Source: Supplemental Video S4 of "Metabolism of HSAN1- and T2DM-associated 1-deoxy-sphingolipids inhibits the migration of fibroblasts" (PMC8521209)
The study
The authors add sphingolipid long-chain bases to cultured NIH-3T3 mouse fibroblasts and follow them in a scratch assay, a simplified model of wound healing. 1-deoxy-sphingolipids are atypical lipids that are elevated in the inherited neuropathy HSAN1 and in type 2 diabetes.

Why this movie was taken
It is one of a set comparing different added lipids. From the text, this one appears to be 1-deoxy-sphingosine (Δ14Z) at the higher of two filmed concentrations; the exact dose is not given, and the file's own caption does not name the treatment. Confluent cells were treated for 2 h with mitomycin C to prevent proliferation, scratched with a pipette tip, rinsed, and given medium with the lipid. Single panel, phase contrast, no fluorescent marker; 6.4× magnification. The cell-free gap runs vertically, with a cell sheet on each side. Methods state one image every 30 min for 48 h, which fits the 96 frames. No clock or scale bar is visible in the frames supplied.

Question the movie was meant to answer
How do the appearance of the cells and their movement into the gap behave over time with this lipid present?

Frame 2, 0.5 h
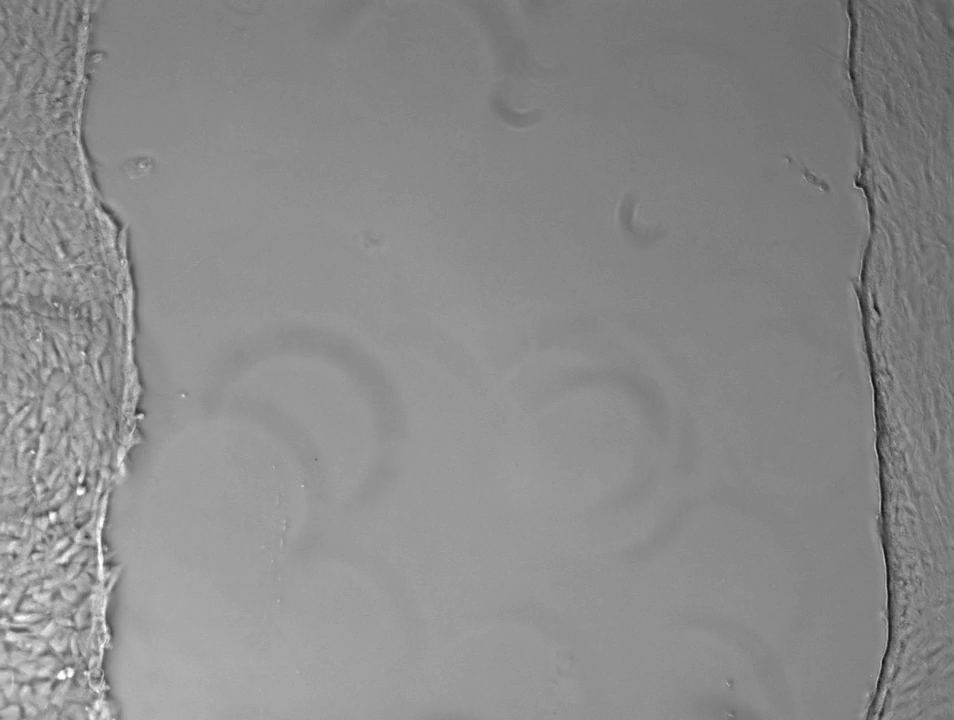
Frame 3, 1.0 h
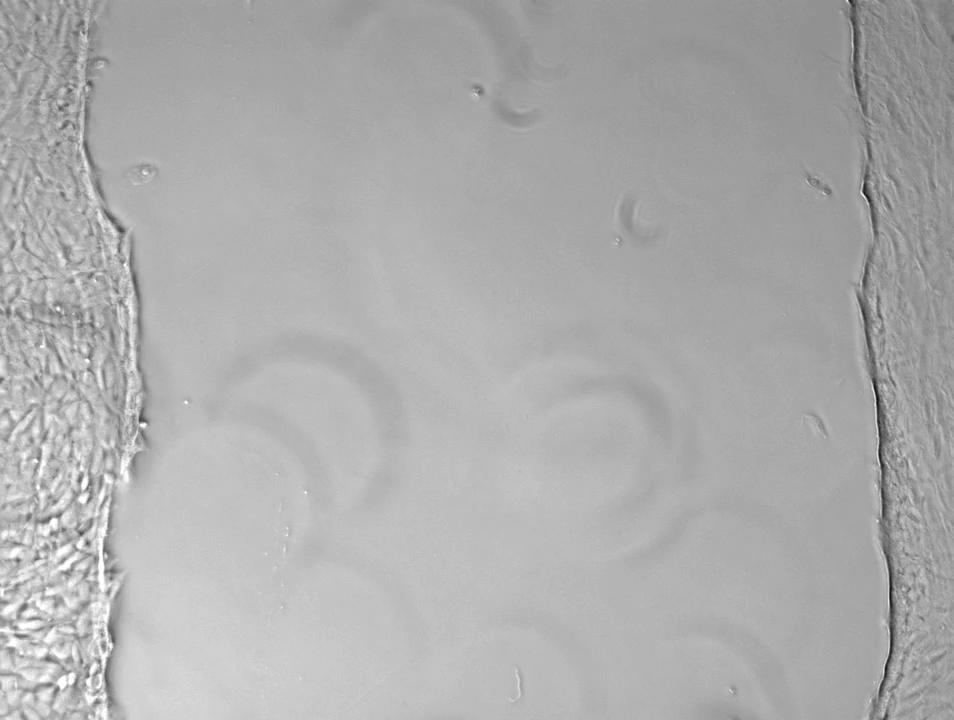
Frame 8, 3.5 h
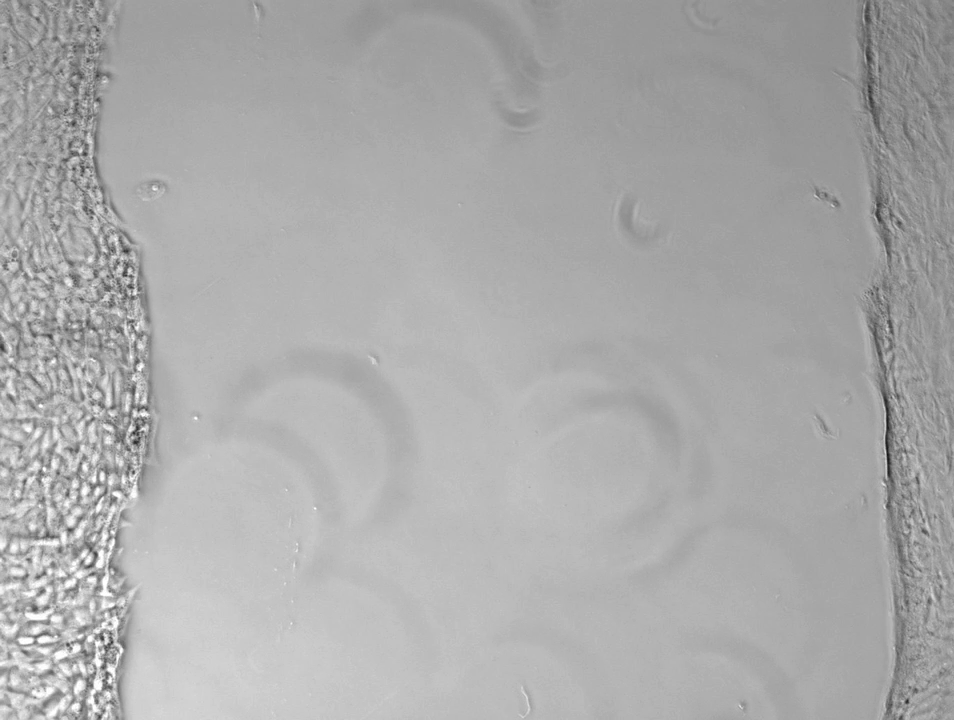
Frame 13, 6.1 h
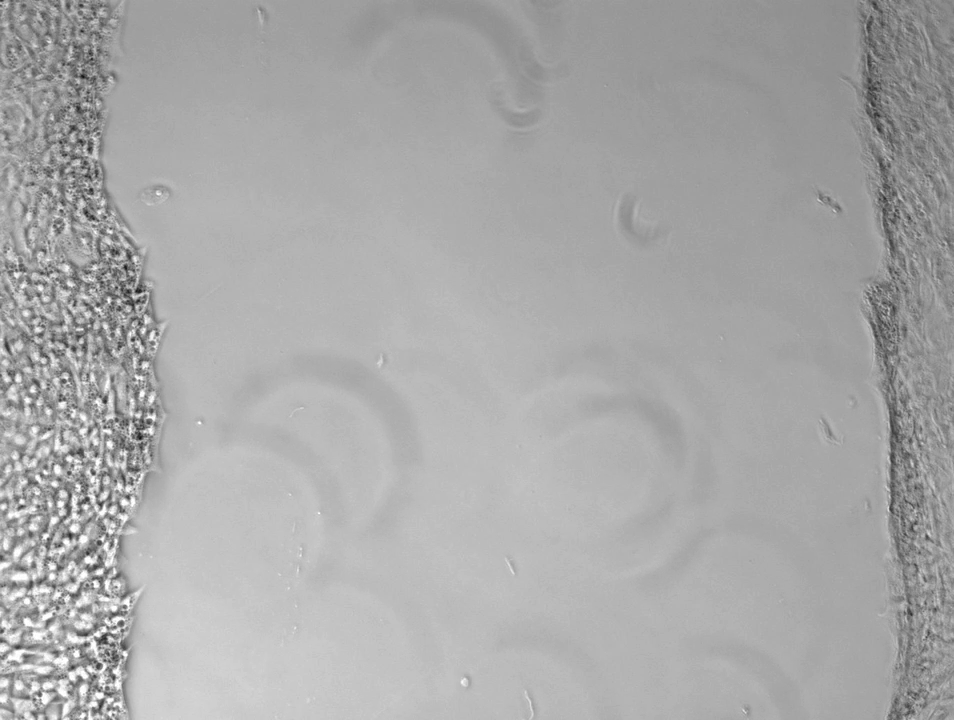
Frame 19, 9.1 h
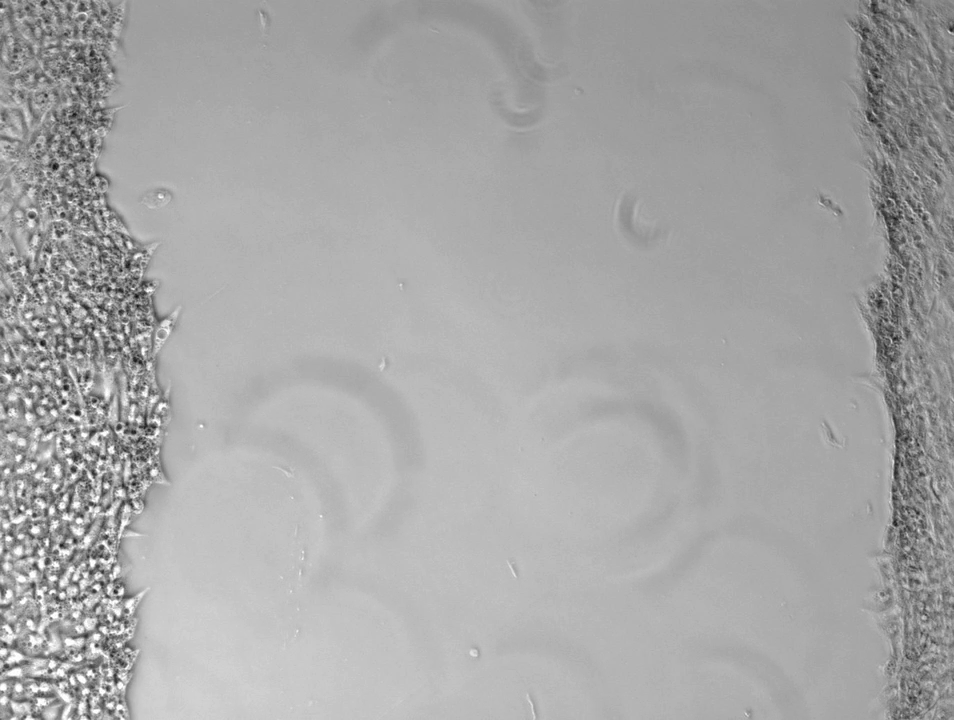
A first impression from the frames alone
Round bodies fill the cells from the wound edge inward, and hours apart on the two sides. Frames: dark round bodies appear in a few patches of ragged-side rim cells at about 2.5 h (frame 6), reach cells well behind the rim by 5-6 h, and form a coarse granular band along the opposite rim only at about 6-9 h. Knowledge: lipid dissolved in shared medium should reach both sheets at nearly the same time, and sphingoid bases can disturb endolysosomal trafficking. Inference: the edge-first order suggests that wounding, a free basal surface, lower packing or a signal passed between cells sets how fast a cell takes up or reacts to the lipid. A spreading vacuolation response is not explained by the background.

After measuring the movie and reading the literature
Lipid-driven cell granules appear edge-first, once
In one movie of fibroblasts given 6 µM 1-deoxy-sphingosine, dark bodies (probably the vacuoles the paper already describes) filled cells about 2 hours sooner at the scratch edge than further in on one side of the gap, but the order was not significant on the other side or in the single other movie with this lipid.

The tests that would decide this are missing: no uptake tracer, no unwounded or barrier-made edge, and only one other movie of this lipid. That movie does not confirm the claim.

Fibroblasts given 1-deoxy-sphingosine fill with vacuoles; the paper reports this and shows it at high magnification. The movie is the 6 µM member of a 4 and 6 µM pair. The question is whether the bodies appear at the wound edge first, and later on one side.

By eye, granules appear in a few left-rim patches at 2-3 h and over most of the visible left sheet by about 6 h. On the right a small rim cluster is visible by 3-4.5 h, with a band following; the first reader put that start too late.

The stage drifts by about 20 px, and strips tied to the moving rim make even vehicle look edge-first. After registration on debris in the gap, left half-rise goes from 4.7 h at the rim to 6.8 h at 54-72 px, with 7 of 8 bands positive and all six settings significant. The right gives 7.9 to 9.3 h, 5 of 8 bands, not significant in any setting; sheet registration gave 7 of 8 there. The right lags the left by 2-3 h. Scatter along the rim is comparable with the lag across it.

Other movies limit the claim. At 4 µM neither sheet is significant (5/8 and 4/8 bands), so the order holds in 1 of 4 sheets with this lipid. Vehicle shows no consistent order. 1-deoxySA, reported as vacuole-free, is edge-first on its right (7/8) and reversed on its left (1/8); the canonical bases are edge-first on the right only (7/7 and 5/6). My signal also rises with every lipid, so it measures granules and rounding together.

I favour known vacuolation seen through an uneven, retracted rim, at about even odds. Vehicle's lack of order counts against it, and rim thickness was not measured. Focus or contrast is a serious rival, chiefly for the side lag. Faster uptake by edge cells is possible; nanoparticle uptake is higher at scratch edges in breast cancer cells. No evidence supports an inward signal.

All four figures, the supplement's text and five other videos give no time-by-position account, and ten searches found none. What is left as new is small: a position-dependent onset in one sheet, cause unknown.

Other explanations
1. A wound or free edge speeds uptake of, or response to, this lipid (the reader's reading): about 15%. For: S4 left, 7/8 bands; vehicle shows no consistent order; nanoparticle uptake is higher at scratch edges in two breast cancer lines. Against: significant in 1 of 4 sheets with this lipid; nothing at 4 µM; no uptake data.
2. Optics, focus or sheet thickness sets when granules can be seen: about 25%, more for the side lag than for the left order. For: early right-sheet relief is about half the left; right side blurred and side-lit; stage drifts for hours. Against: strips are scaled to their own maximum; S3 has a similarly faint right sheet but no consistent lag. Focus itself was not measured.
3. Chance patchiness along a short rim: about 7%. For: scatter comparable with the lag; 1 of 4 sheets. Against: left holds in six settings, though these share the same pixels.
4. A cell-to-cell signal moving inward: about 2%; no test. 
5. Uneven lipid delivery: about 1%. For: side lag. Against: hours seem long for mixing in a 48-well plate (inference).

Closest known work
PMC8521209 (opened in passages): same movie, vacuoles reported. Left as new: only a time-by-position reading, significant in 1 of 4 sheets with this lipid.
PMC11766853 (opened in passages): nearest for edge position. Breast cancer cells within 60 µm of a scratch carry more nanoparticles than cells further in (0.063 vs 0.046; 0.039 vs 0.027). Differs: particles, not a lipid; no vacuoles; other cells.
PMC12390525 (opened in passages): cites Solhaug 2020, in which AOD, structurally related to 1-deoxysphinganine, causes transient lysosomal/late endosomal vacuoles in HepG2. Solhaug not opened. No spatial order in the passages read.
PMC9976930, PMC8350895, PMC13350846 (search openings only): sphingolipid analogue SH-BC-893 alters endolysosomal trafficking; not opened.
Ten searches of titles and abstracts gave no edge-first vacuolation report; several returned little that was relevant, so absence is weak evidence.

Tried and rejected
A check: rim mask failed, empty output. A check: strips tied to the moving rim; even vehicle looked edge-first, so not used for timing. A check: strips fixed in the frame; invalidated by the drift found in a check. A check: sheet-registered; cell motion can mislead this registration, so a check repeated S4, S3, S2 and S1 with gap registration, three scales and two thresholds, which weakened S4 right and S3. S5 and S7 were not repeated that way. Raw relief is not specific and rises in vehicle too; for S4 left its gradient is weaker (+1.0 h/100 px, 6/8 bands). Not run: focus metric, rim thickness, blinded granule counting. Pixel size is not given, so one vacuole cannot be told from a cluster.

